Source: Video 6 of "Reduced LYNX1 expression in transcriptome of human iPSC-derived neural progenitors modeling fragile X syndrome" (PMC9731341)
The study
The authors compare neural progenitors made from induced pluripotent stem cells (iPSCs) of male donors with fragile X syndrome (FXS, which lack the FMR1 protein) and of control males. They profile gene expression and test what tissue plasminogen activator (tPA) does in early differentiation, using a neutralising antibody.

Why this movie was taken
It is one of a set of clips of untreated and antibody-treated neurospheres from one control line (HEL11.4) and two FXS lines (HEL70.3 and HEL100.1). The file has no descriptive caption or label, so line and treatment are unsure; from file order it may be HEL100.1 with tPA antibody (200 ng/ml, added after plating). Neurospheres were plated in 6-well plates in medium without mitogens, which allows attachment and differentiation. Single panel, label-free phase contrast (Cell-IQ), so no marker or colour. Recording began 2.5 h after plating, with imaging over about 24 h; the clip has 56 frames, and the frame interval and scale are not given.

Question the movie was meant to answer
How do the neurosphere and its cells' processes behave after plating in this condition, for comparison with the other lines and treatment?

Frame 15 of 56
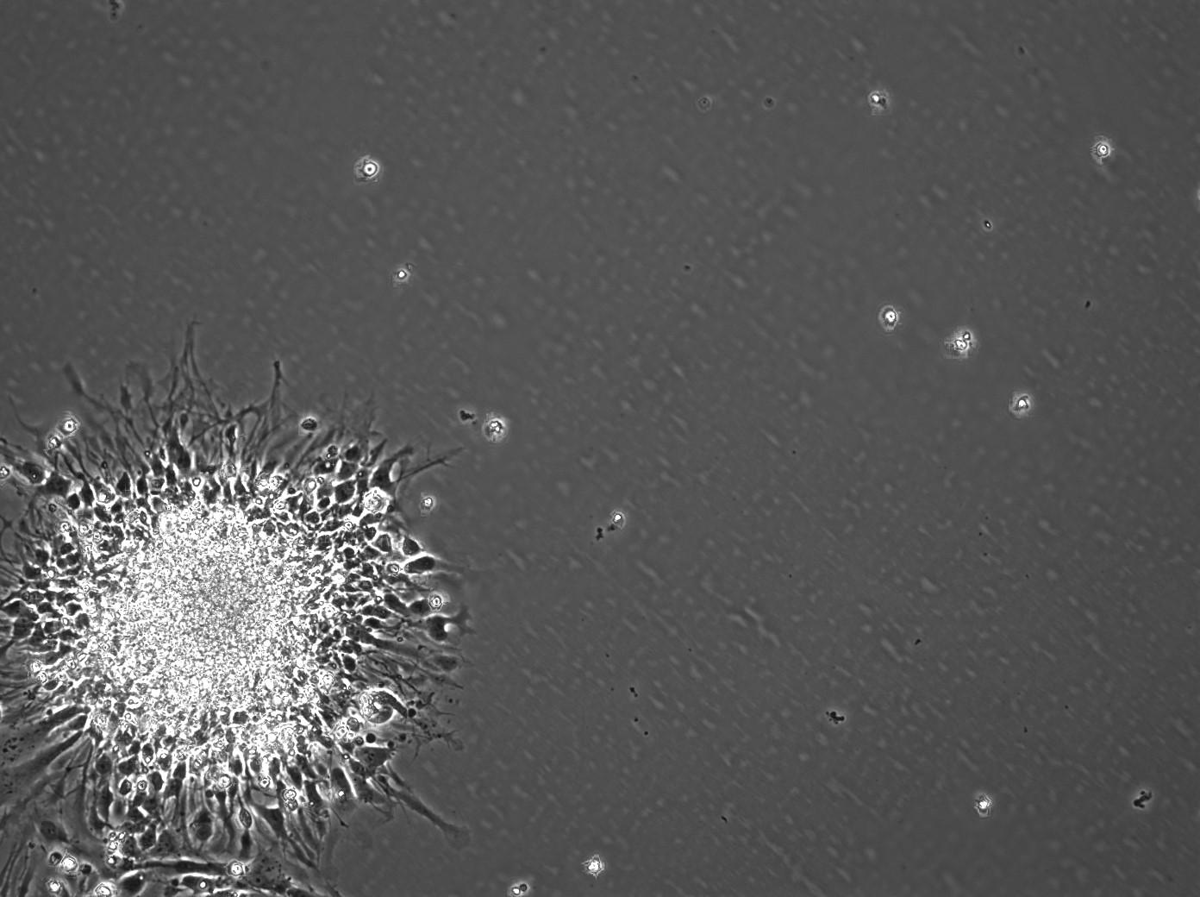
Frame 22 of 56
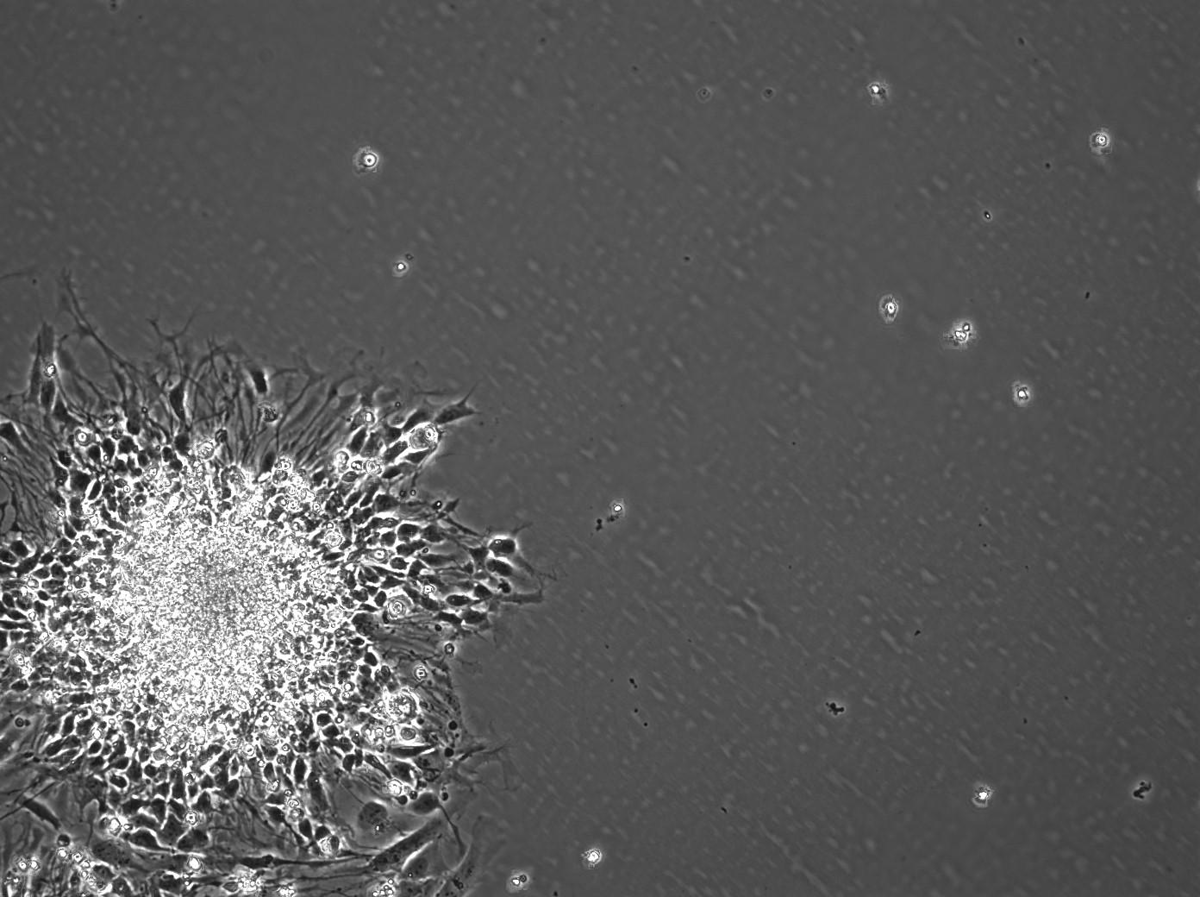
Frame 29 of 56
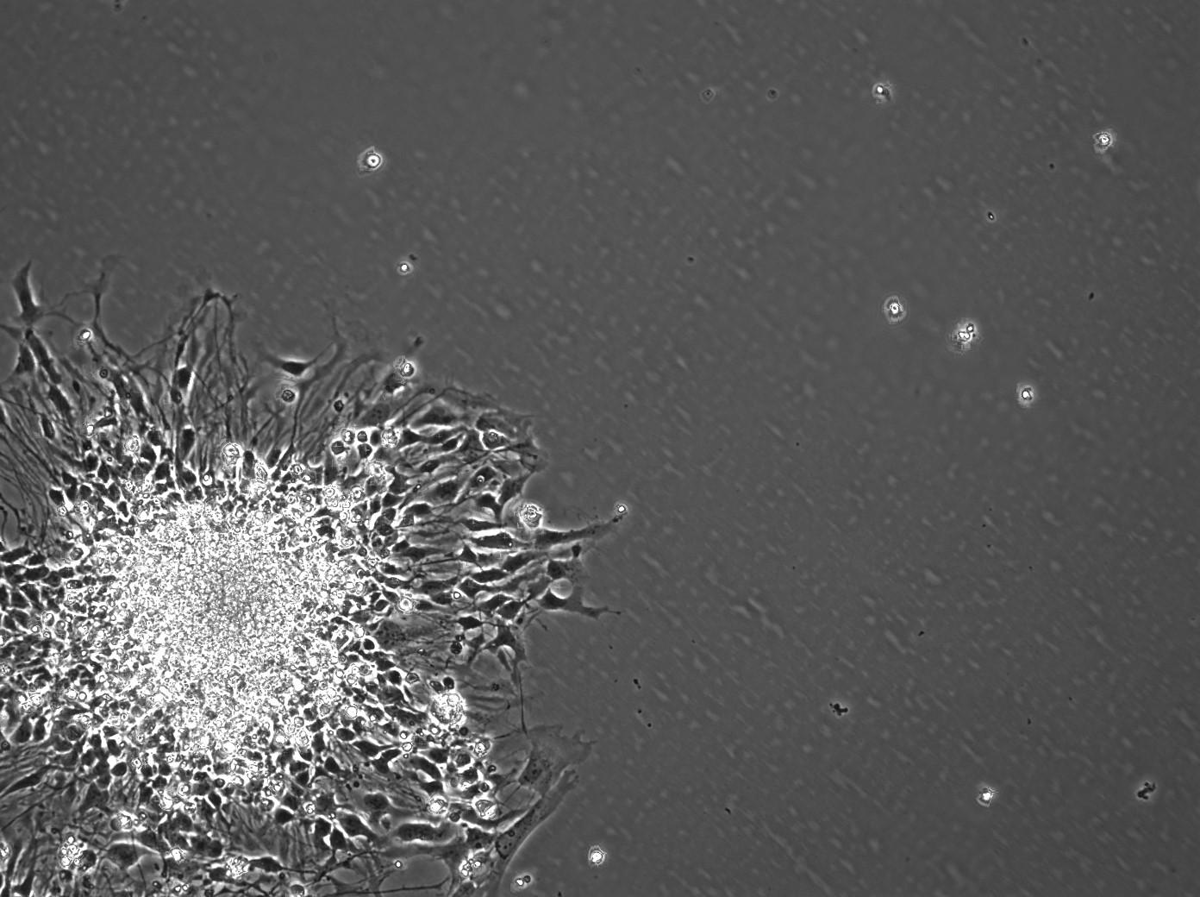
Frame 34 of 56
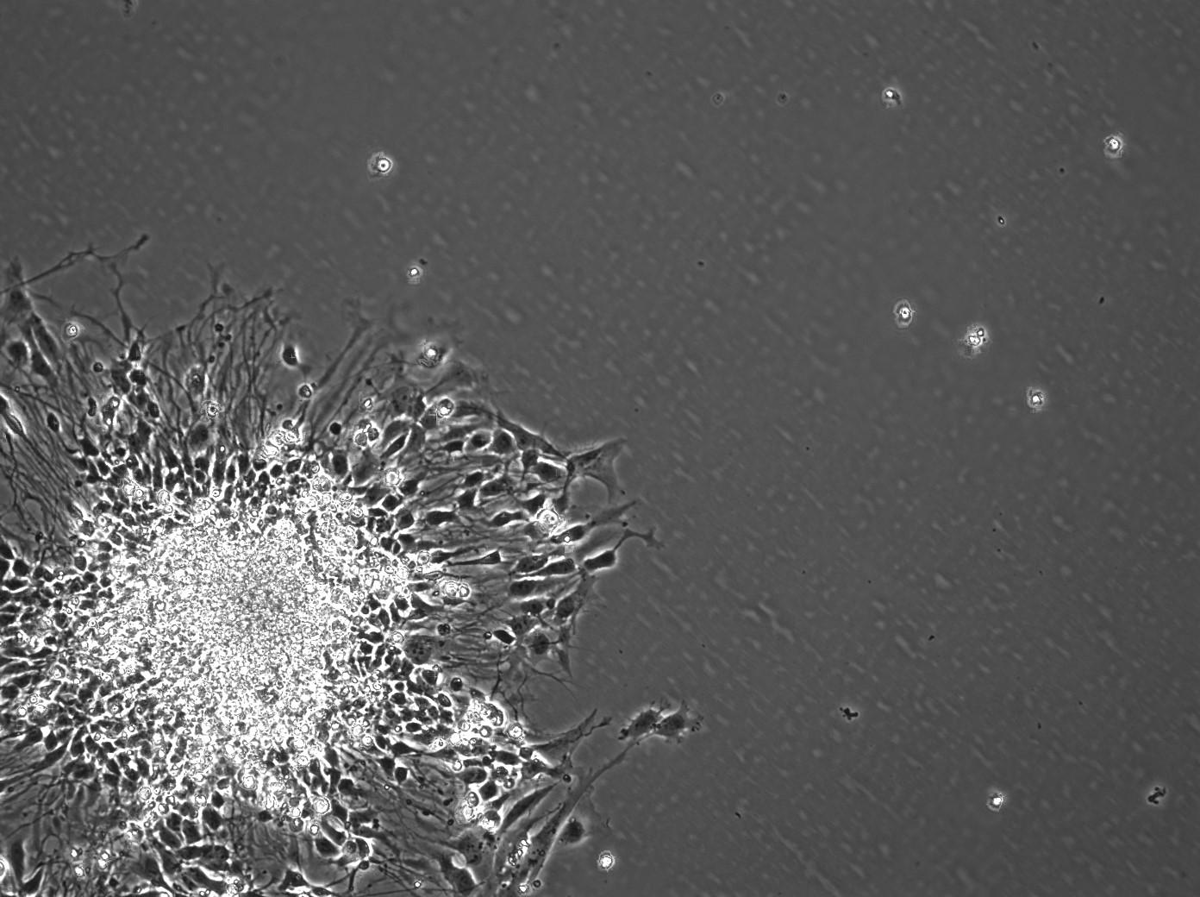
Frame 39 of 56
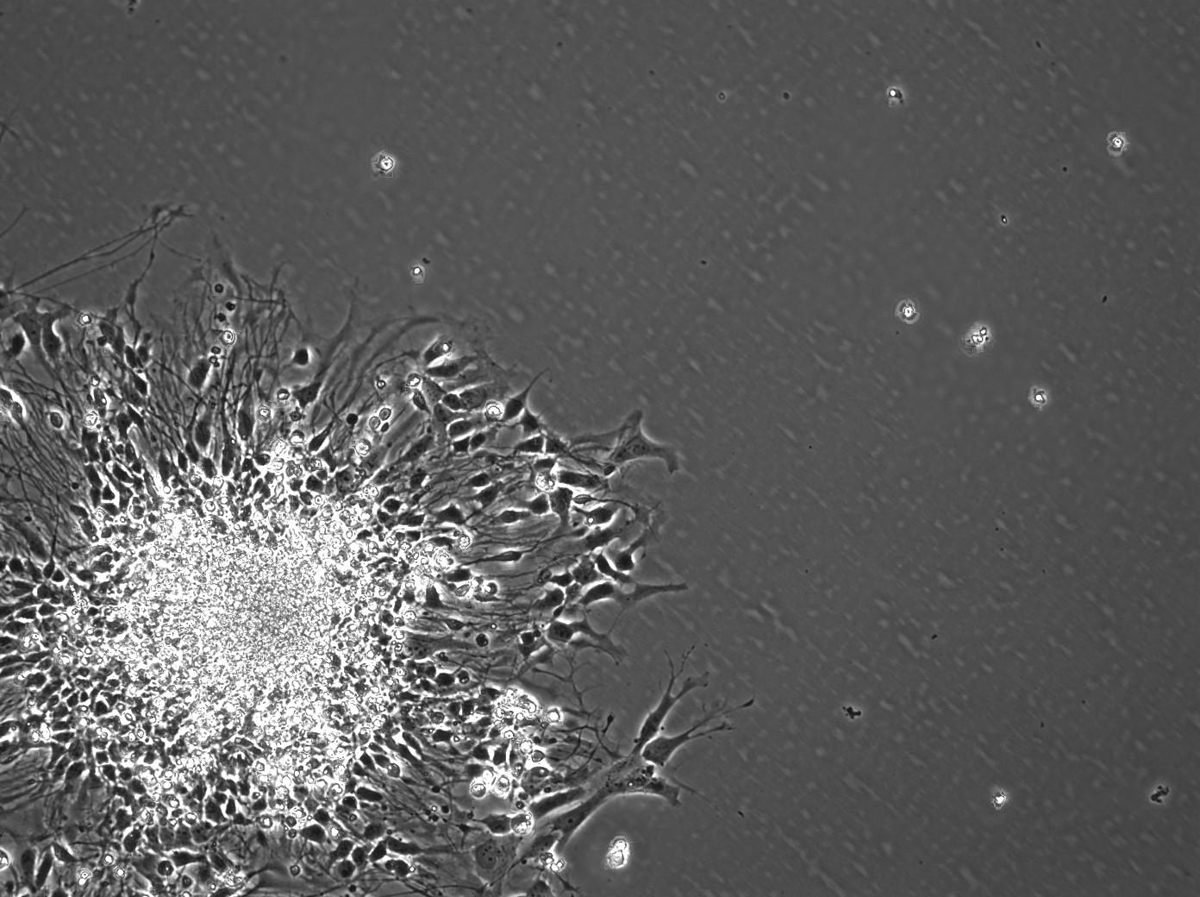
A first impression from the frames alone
The progenitor front may clear round bodies from the substrate one after another. Frames: the notes describe one capture (frames 30-33), but similar losses seem to occur wherever the front arrives. A small round body near the upper open-side rim is no longer distinct between frames 15 and 16. The larger body ahead of the upper lobe is met by a process in frame 21 and is missing from its place in frames 22-23, when bright round material lies among the lobe's cells. Bright material outside the lower flank is drawn up in frames 39-41. Round bodies beyond the front's reach stay in place to frame 56. Established: actin flow can carry objects bound to a protrusion rearward, and non-professional phagocytes can engulf dead neighbours. Inference: early neural progenitors may scavenge debris as they spread. If so, the brief 'rounding' of a lobe-tip cell near frame 22 could be captured cargo rather than a change in that cell's shape. Frames alone cannot separate uptake from being overrun.

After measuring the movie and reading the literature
Some loose bodies are dragged back by progenitors
As human neural progenitors crawl out of a plated neurosphere, their processes catch some loose round bodies, probably dead cells, and pull them backward, but the movies do not show that the cells eat them, and many bodies stay put as the cells arrive.

No test of uptake is possible with these clips: there is no membrane label, acid-sensitive dye, depth series or inert bead. What follows concerns movement only.

When a neurosphere settles and its progenitors crawl outward, the dish is littered with round bright bodies and small dark clumps, probably dead cells and fragments. The first reader suspected that the front clears them. After drift correction, eight of nine bodies that I scored by eye as contacted left their place, against none of eleven unreached. Only two of the nine were followed securely backward. One is touched at frames 29-30, lies about 70 pixels nearer the sphere three frames later, and stays bright with one cell until at least frame 45. Another is touched at frame 20 and lies some 50 pixels inward at 22, then as a ringed inclusion amid a lobe cell. The small body lost at frame 16 has no proven fate. The lower-flank event is muddled by a second rounded body, possibly a living cell. A body at the left edge was contacted and kept riding on the cells.

The other clips narrow the claim. In V4 a lamella carries one body about 80 pixels rearward and parks it behind the cell still bright; its neighbour also leaves, by an unseen path. In V3 one is drawn back along a process. By eye only, a cell in V2 tows a body and sets it down, and a bead in V1 moves beside a cell. V5 shows no tow. Against general clearing, 15 of 39 objects in V3-V5 with cells arriving nearby were still matched in the last frame, and 24 were lost, while 3 of 25 without arrival were lost too. That automatic count is noisy. A V3 body was touched for about nine frames without moving.

So contact-dependent carriage of some bodies is seen; scavenging, and the cause of the movement, are untested. The rounding near frame 22 coincides with one arrival, but the rounded object is much larger than the body, so it is a cell rather than merely cargo.

The paper's text as read, Figure 3 and Table1 do not report this; Figure 1 was not opened. The nearest precedent is strong: astrocytes in mouse neural stem cell cultures attach processes to corpses, gather them and engulf them (PMC3312890). What is left is the earlier, human progenitor setting, for gathering alone.

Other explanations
1. Phagocytosis. For: c becomes a ringed inclusion within a cell outline, and e travels with one cell for over 12 frames. Against: e keeps its contrast, and the V2-V4 bodies look outside cells and stay bright. At least one main-movie body internalised: about 40%. Uptake as the usual fate: about 10%.

2. Overrun or hidden in place. Against: c and e are tracked 50-70 px away. Possible for d, three of the dark clumps, the V5 body, and an unknown share of the 24 automatic losses. About 25% as the main account.

3. Floating off or stage artefact. Against: 11 unreached bodies stay within 4.2 px, though 3 of 25 unreached objects in V3-V5 were also lost. About 5% overall; possible for l and for the first V4 body.

4. Some bodies are living rounded cells that re-spread. For l, thin processes appear on the frame 40-41 object. About 40% for l only.

5. The rounding near frame 22 is cargo. A large rounded body at 22 carries a small ring at c's tracked position and is gone by 23. It is much larger than c, so it is a cell, perhaps rounding as it takes or meets c. One event; mitotic or contractile rounding is not excluded.

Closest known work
Nearest: PMC3312890 (opened). Mouse neural stem cell cultures differentiated 8-10 days and scratched; time-lapse shows astrocyte processes adhering to dead cells and gathering them toward the cell body, with engulfment shown by electron and confocal microscopy and ingested material stored rather than degraded. Same: contact, gathering, persistence. Differs: astrocytes after injury; neurons and immature nestin-positive neurons were not in close contact with dead cells. Left as new: only the earlier, human iPSC-derived day-1 progenitor setting, with gathering and no proof of uptake.

PMC11390485 (opened): hair follicle stem cells clear apoptotic corpses and it names neuronal cells among non-professional phagocytes. Same principle, other tissue.

PMC10820749 (abstract only): zebrafish radial Mueller glia contact dying cells and form phagocytic cups.

PMC10014810 (opened): review; passages returned concern microglial phagocytosis.

From memory, not found in checks: doublecortin-positive progenitors and migratory neural crest as phagocytes. Leads only; they would further reduce novelty.

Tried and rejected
- Automatic brightest-peak tracking jumped to halos for d and e; replaced by hand-guided refinement, so those positions depend on my guide points.
- The same tracker jumped between objects in V2 and locked on another dark speck in V1, so both are by eye. In V4 the two tracks merge onto one body at frame 14, so only one is independent.
- Automatic arrival and loss: 24 of 39 versus 3 of 25 lost in V3-V5, reported because it weakens the near-complete clearing suggested by 8 of 9. No test was run on it. V1 and V2 were not pooled.
- In the main movie that detector called e present to 43, a false match, since e is tracked away from 31.
- Body d's contrast control failed.
- The body at (1174,206) left by frame drift and was excluded.
- Untested: identity of the bodies, uptake, motor, line or treatment effects.

